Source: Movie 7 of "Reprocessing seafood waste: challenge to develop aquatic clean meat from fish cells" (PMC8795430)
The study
The authors established a cell line, deSc, from fin tissue of the thread-sail filefish Stephanolepis cirrhifer. The cells are normally fibroblast-like, about 20–50 µm in size, and are kept in L-15 medium with fetal bovine serum on collagen I. The authors change the medium, serum or culture surface, without genetic manipulation, and film how the cells respond.

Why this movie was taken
It belongs to a series testing different sera. Here deSc cells are in L-15 medium with horse serum in a non-coated flask; culture is at 25 °C without added CO2. It is a single-panel, greyscale transmitted-light time-lapse with no fluorescent marker, so brightness reflects optical contrast only. The methods give one picture every 60 s for differentiation movies; the total duration and the interval between frames of this file are not stated. No clock or scale bar is visible in the frames supplied; the only label is a copyright notice.

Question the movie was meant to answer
How do the shape, arrangement and movement of the cells behave over time under horse serum?

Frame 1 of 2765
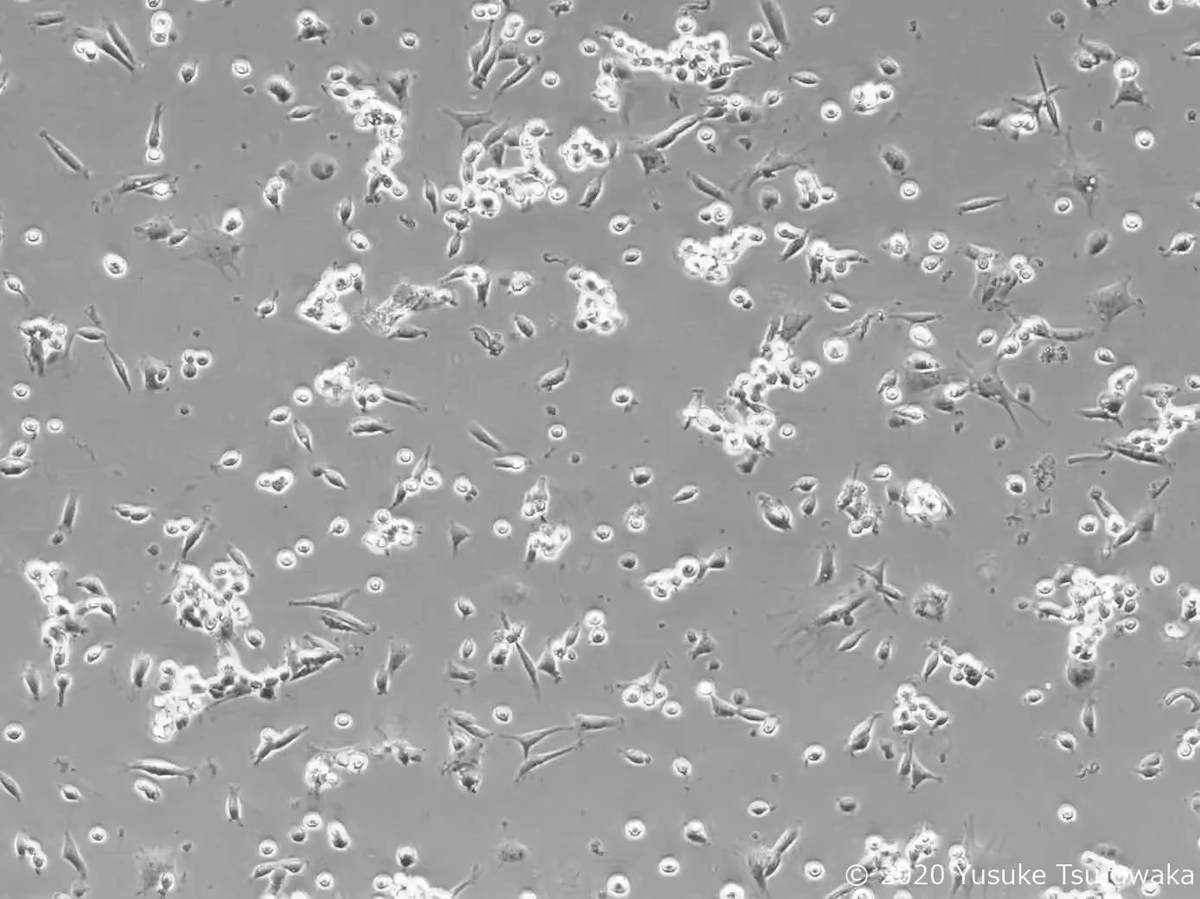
These are deSc cells, a line from filefish fin tissue whose cells normally take a fibroblast-like form. Fibroblasts generally hold the substrate through integrins, extend actin-driven protrusions at the front and use actomyosin to pull the rear along; firm anchorage lets them flatten, while weak anchorage lets cortical tension round them up. Without the usual collagen I, these cells must probably grip proteins adsorbed from horse serum, such as fibronectin and vitronectin, plus whatever matrix they secrete. The experiment therefore asks how the new serum, together with the bare plastic, shifts the balance between spreading, crawling and cell–cell adhesion.

At the start the population is sparse and only partly anchored. Many cells are round with a bright halo, the phase-type contrast of thick, weakly spread bodies. Others have polarised into short spindles, and a few have flattened with several thin processes, so the surface does support adhesion. Many rounded cells sit in clumps and chains, some with elongated cells at their edges, suggesting that cell–cell contact competes with substrate attachment, although incomplete dissociation at seeding could also explain them. A few granular, ragged bodies are probably dying cells or debris. One frame cannot tell whether the round cells are still attaching, detaching or dividing.

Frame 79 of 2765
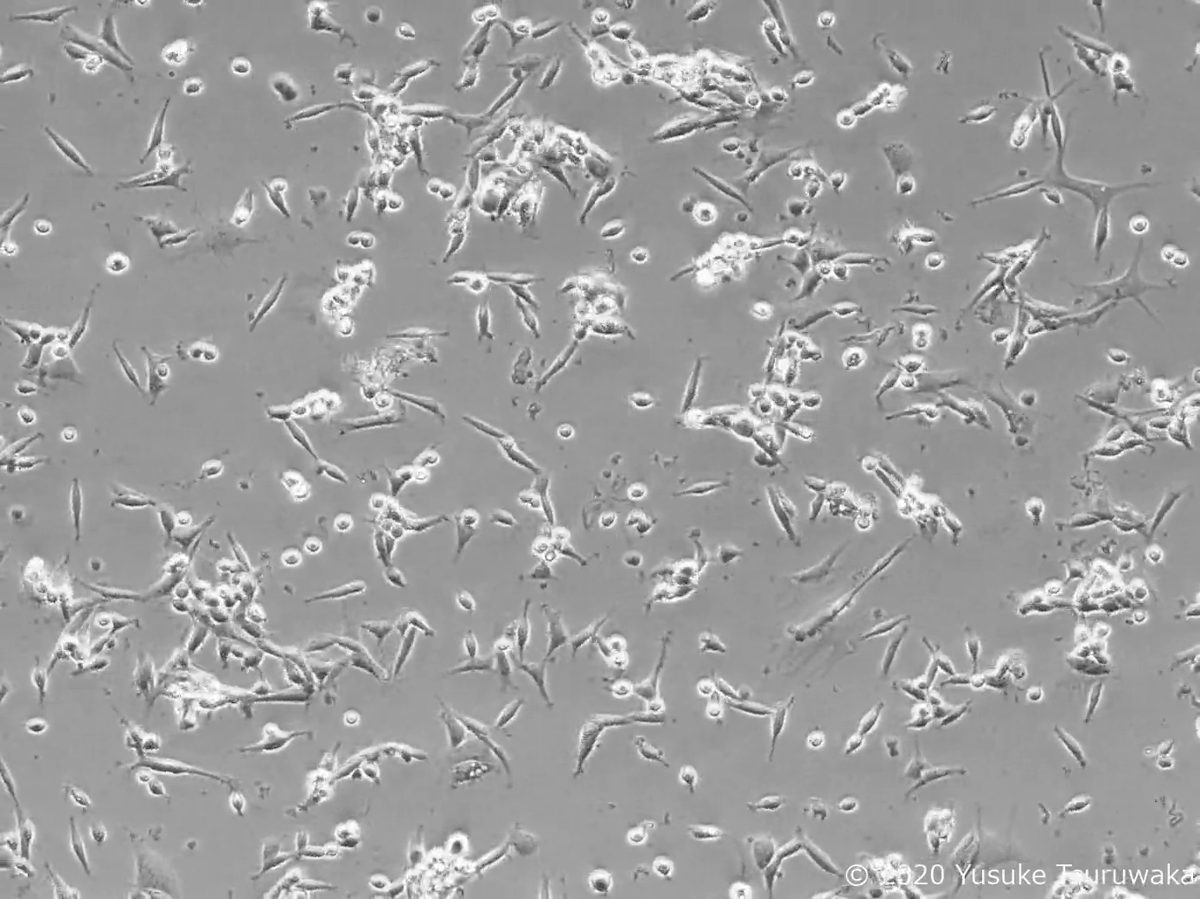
The deSc cells are anchoring and polarising, so many of the earlier round cells were probably still attaching rather than leaving the surface. Across the field, rounded bodies have given way to thin spindles, and haloes have weakened as cells flatten. Integrin grip on adsorbed serum or secreted matrix proteins probably now lets actin protrusion and traction outweigh cortical rounding, even without collagen I.

Spreading is gradual and uneven. Cells at clump margins extend outward while their neighbours inside stay round, probably because only the edge cells reach free plastic. Many isolated cells also remain round, so crowding is not the only limit; some may be slow to attach or no longer viable.

Contacts are also being rearranged. Spindles meet end to end in short chains and bridge between clumps, and one open, ring-like clump draws in late in the interval into a compact mass. Actomyosin pulling through cell–cell adhesions could explain this closure, though cells crawling into the gap could contribute.

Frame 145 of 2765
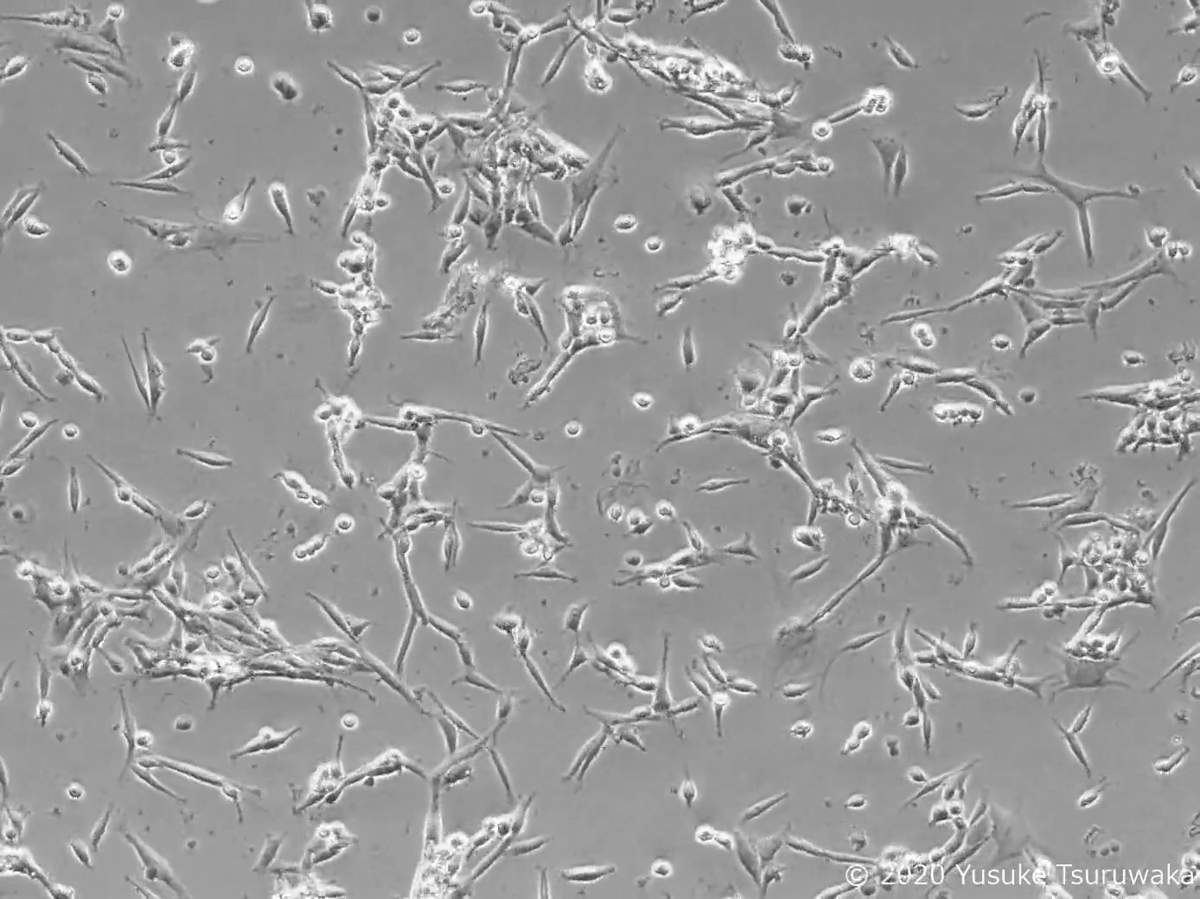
The deSc cells are now organising into a multicellular network, as spreading cells turn clump edges into bridges. Spindles join end to end: one chain first arcs between two small clumps, then a branched strand grows from a neighbouring clump toward the lower cell masses, nearly linking them late in the interval. Cells probably crawl along one another and hold contacts through cadherin-type adhesions, while actomyosin traction tautens the strands. Phase contrast cannot show whether touching cells have fused.

Substrate grip and cohesion still compete. The large upper clump loosens as cells fan from its underside, and another mass resolves into roughly parallel spindles, consistent with mutual contact guidance. Yet one clump at a chain end briefly balls up before its cells extend again, so cohesion can temporarily win.

A ragged granular body shifts quickly and is drawn out between neighbours, probably debris or a damaged cell being pulled by attached cells. Many isolated round cells remain unspread.

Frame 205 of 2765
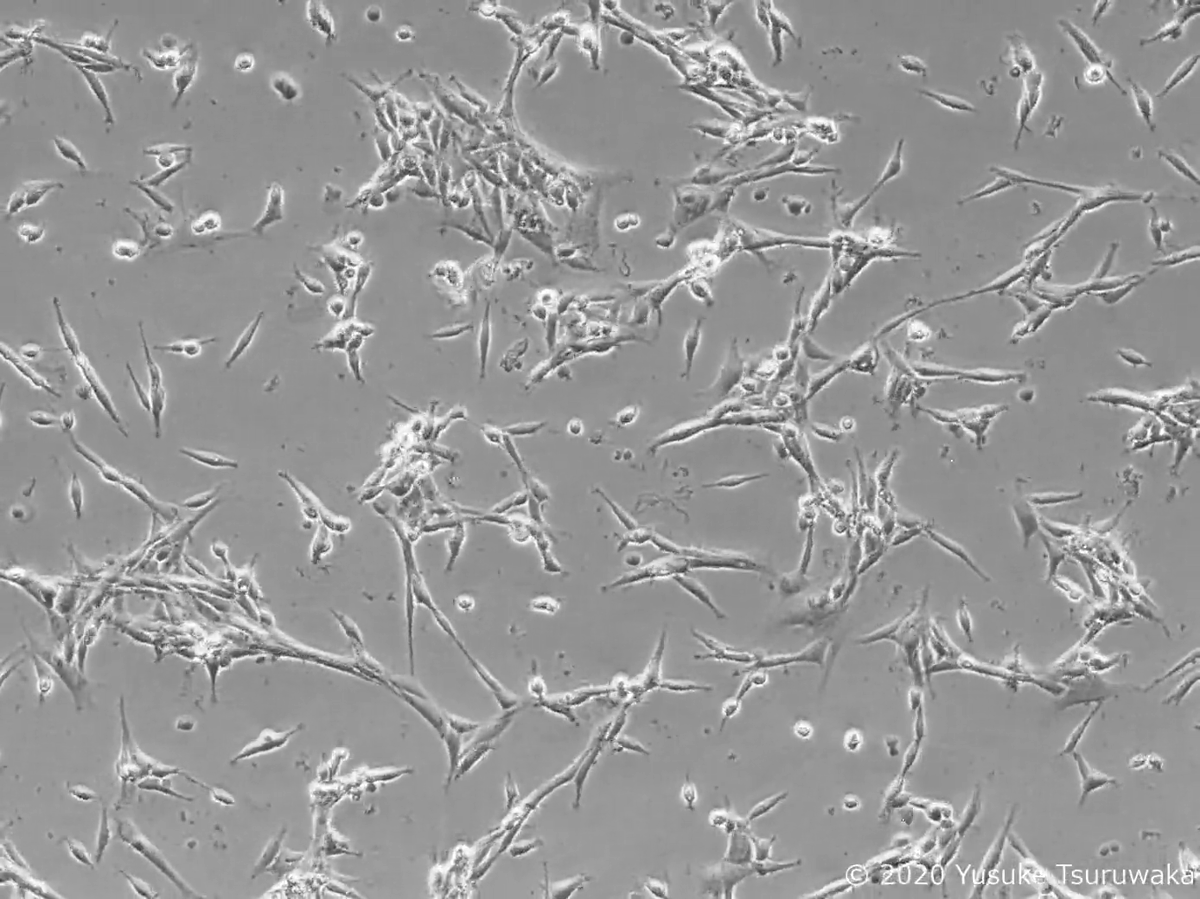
The deSc network is now under tension and remodelling: contacts that hold become bridges, while others give way. A small clump joins its neighbour across a gap, and a long process links the right-hand strands to the central network. Between these slow joinings, two adjoining clumps abruptly draw into one compact bright mass, probably because actomyosin contraction overcame weak substrate grip on one side, and cells soon extend from it again. In the lower field, the strand from the main junction to the bottom clump parts; that clump instead becomes connected through a diagonal strand to another chain.

The large upper clump keeps flattening into closely aligned spindles, with a broad thin cell spread at its side. Its free edge becomes a smooth concave arc, the shape expected when edge tension is held between anchored points. The granular body stretches and then recoils into a compact form, supporting passive pulling. Scattered round cells persist, so adhesion remains uneven.

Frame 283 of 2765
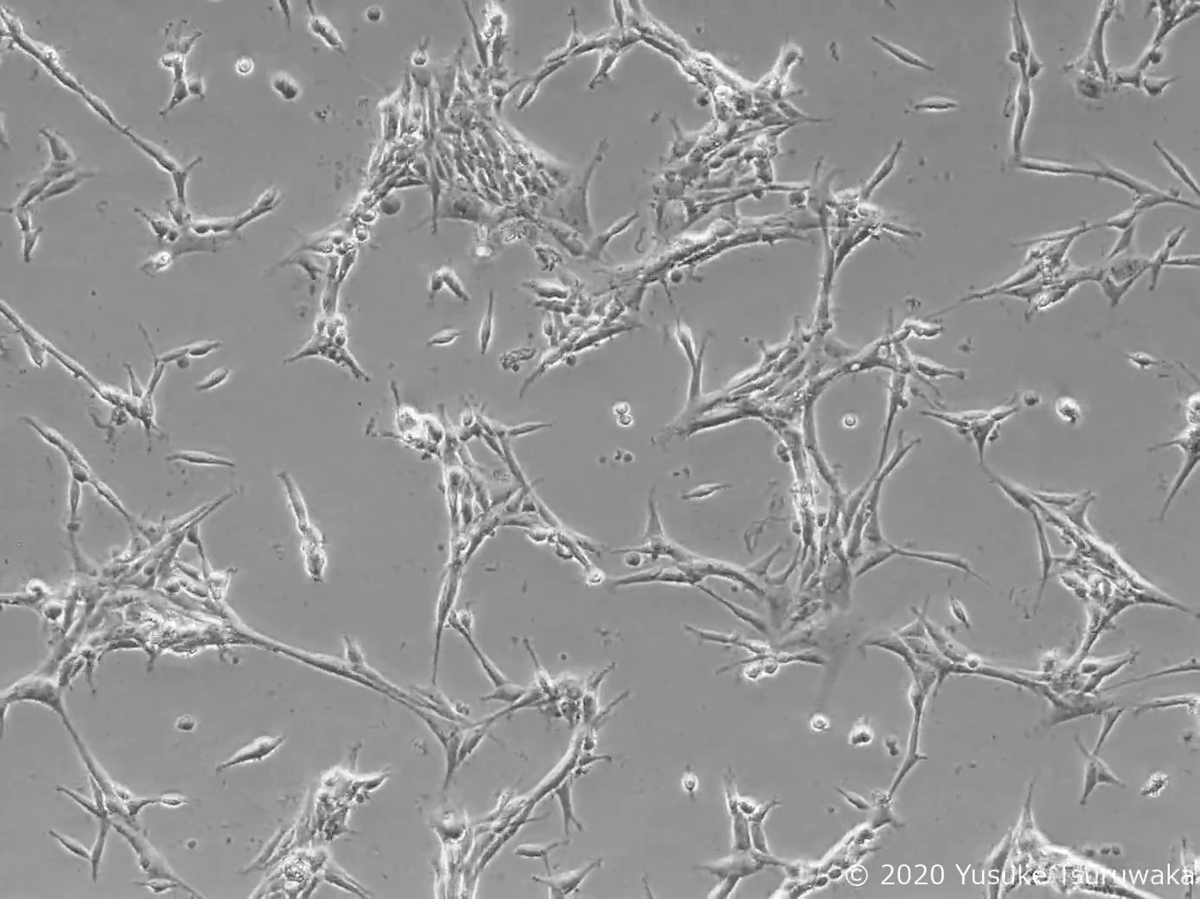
The deSc cells are consolidating the network: loose links thicken into shared cables and lone cells are recruited. The compact bright node above the centre draws out into a long, smooth strand of aligned spindles, while cells along the underside of the large upper clump reach it and join. Cells probably crawl along neighbours' bodies, with actomyosin tension straightening the strand. One isolated spindle attaches to the clump below, then extends a thin process toward this strand. The bright clump left of centre flattens into a chain that reaches the central group, though a rounded cap remains.

Tension still reshapes weaker links. In the lower field, a junction's side branch draws in quickly, leaving a curved strand that sends out protrusions again. The granular body is pulled up to the large clump, again consistent with passive traction.

One lone cell rounds up and becomes a touching pair of round cells, probably a division. So some persistently round cells may be inert, but rounding need not mean detachment.

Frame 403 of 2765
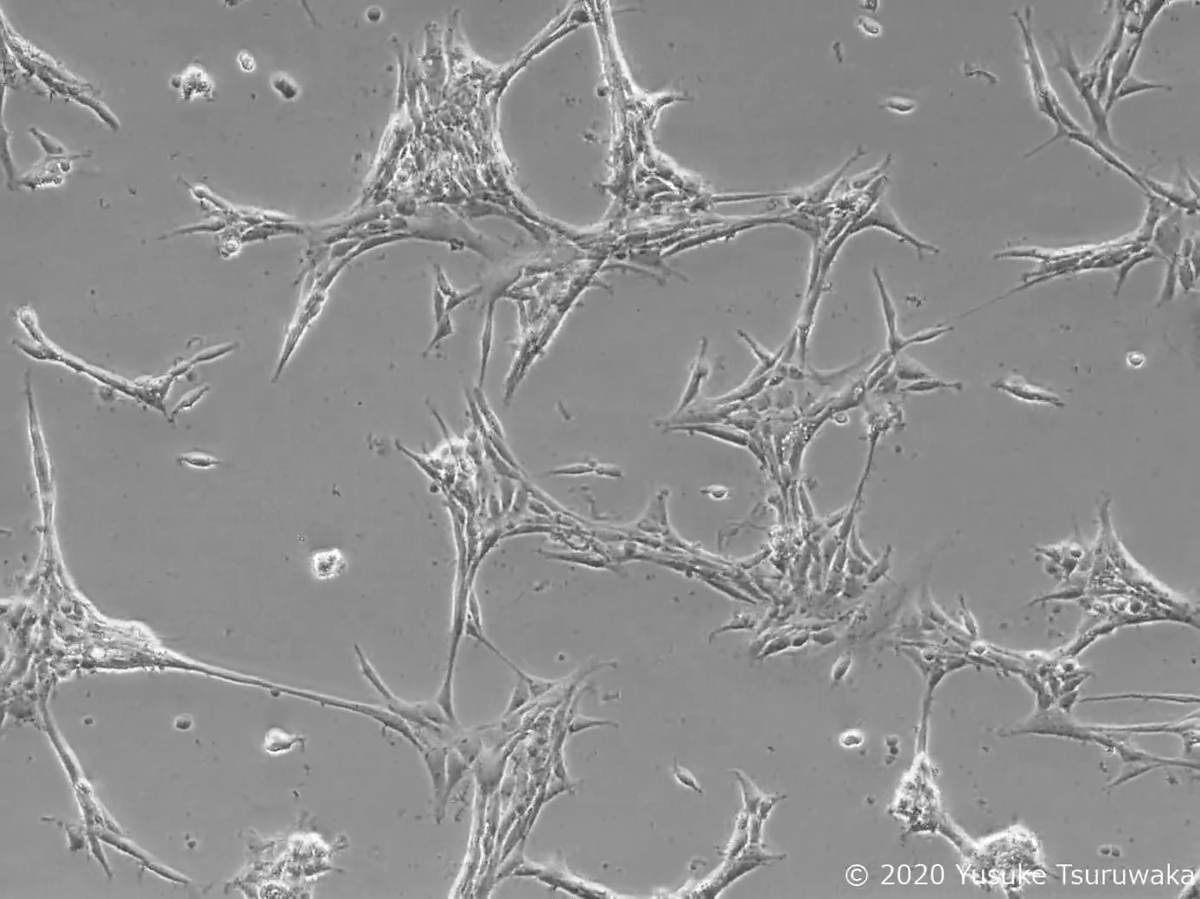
The deSc network is being tightened by its own contractility: adjoining masses fuse into fewer, thicker cables, and links break when the pull exceeds their grip. The large upper clump merges with the strand below it, and their edges become smooth concave arcs around a rounded gap, with a broad, thin cell spread along the underside. At the left margin, the branched mass draws in its spikes to form a compact node with tapered, straight cables.

One tug-of-war is visible. The upper clump's left arm reaches a small group held by a long cable; the cable then parts abruptly, leaving the group with the clump. Probably the weaker adhesions failed first. Near the bottom, strands ball up into bright masses, while a right-hand clump balls up and then respreads, so rounding is partly reversible. Left of the central group, an isolated short chain of cells abruptly loses its stretched end and balls into a small compact cluster, so this collapse does not need the network.

Lone cells still add links: a spindle lengthens to bridge most of the gap below the upper strand. A round pair flattens into end-to-end spindles, supporting the earlier reading of division.

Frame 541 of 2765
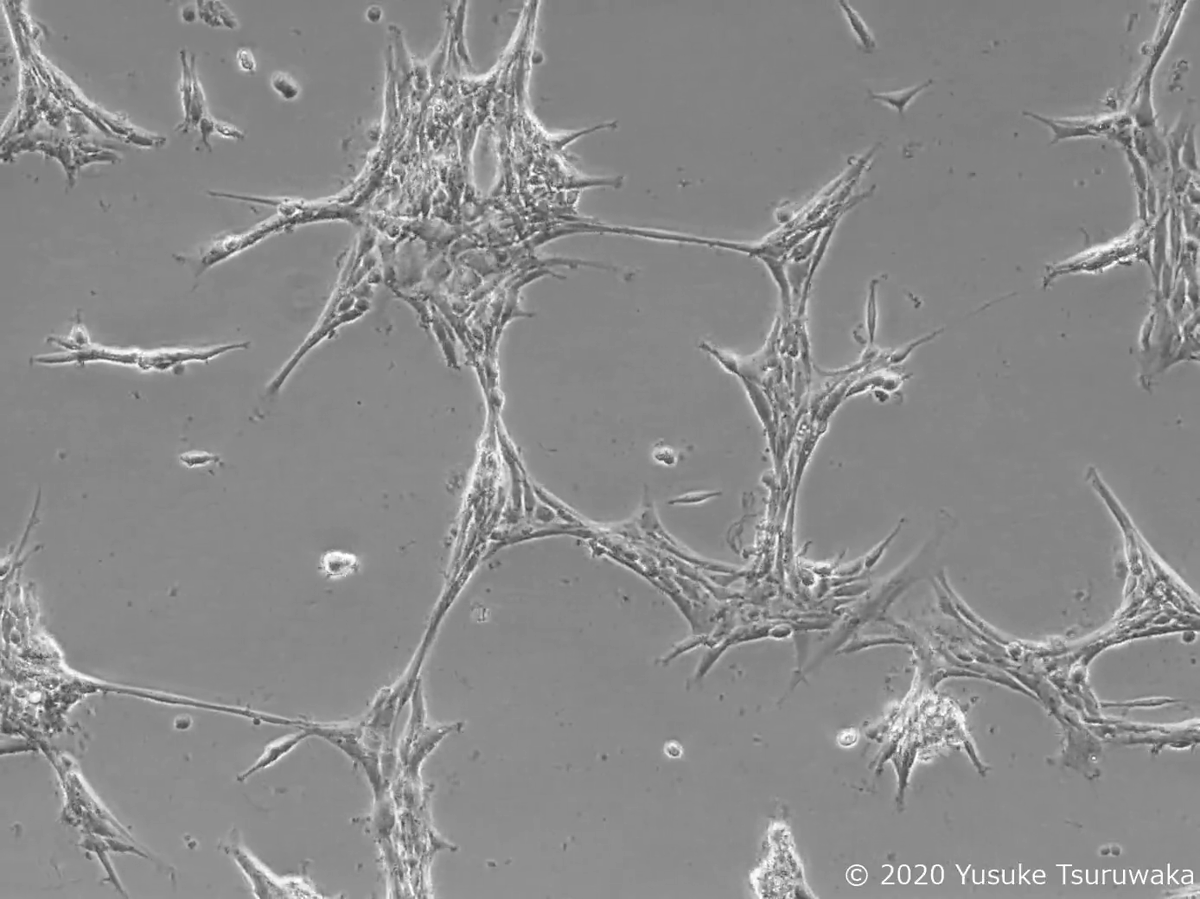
The deSc network is coarsening: its own tension closes small gaps, compacts cells into nodes and leaves fewer, straighter cables. Spindles from the upper mass meet those of the central node, and this contact thickens into a continuous cable, completing a large loop. The rounded gap in the upper mass narrows steadily to a slit, while the broad strand to its right thins to one taut cable, probably as cells are drawn into the masses at either end.

Weaker anchors fail abruptly. The curved bottom strand parts and its ends draw back; later, the merged lower-right clumps lose their downward hold and recoil into a ball with radiating spindles. A lone spindle joins the central-right side arm, which then collapses into a knot trailing a thin process.

One short spindle rounds up late, so division or detachment is possible. A ragged body near the upper left spreads into spindles, so my early reading of such bodies as dying or debris does not hold for all of them.

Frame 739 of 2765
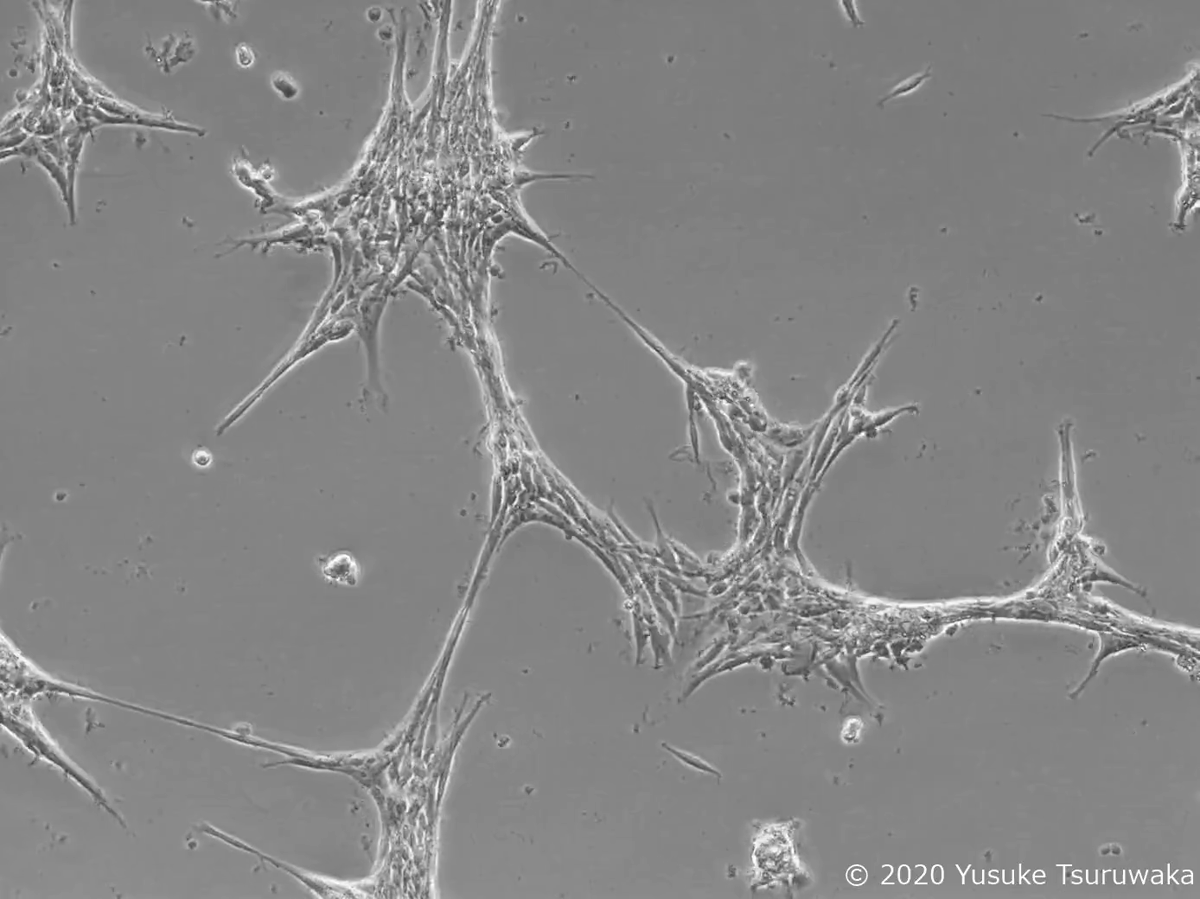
The deSc network is pulling balled masses back in and stretching them into tension-bearing cables, so balling up is largely reversible where a mass stays tethered. The recoiled lower-right ball is drawn up against its strand, lodges between it and the central node, then flattens over a longer period into one taut cable with smooth concave edges. Probably actomyosin hauls the ball in, then anchored neighbours stretch it while its cells crawl out. The slit in the upper mass closes, and its cable to the central node thickens.

Grip still fails abruptly. Late on, the corner node at the right of the loop recoils toward the centre, yet its cable to the upper mass holds and lengthens. It probably catches the lone spindle that had been elongating inside the loop. An unattached chain at far left balls up and leaves view, while a rounded group at upper left joins the upper mass.

Below the centre, a round cell spreads into a spindle, rounds briefly and respreads, so some long-rounded cells remain viable.

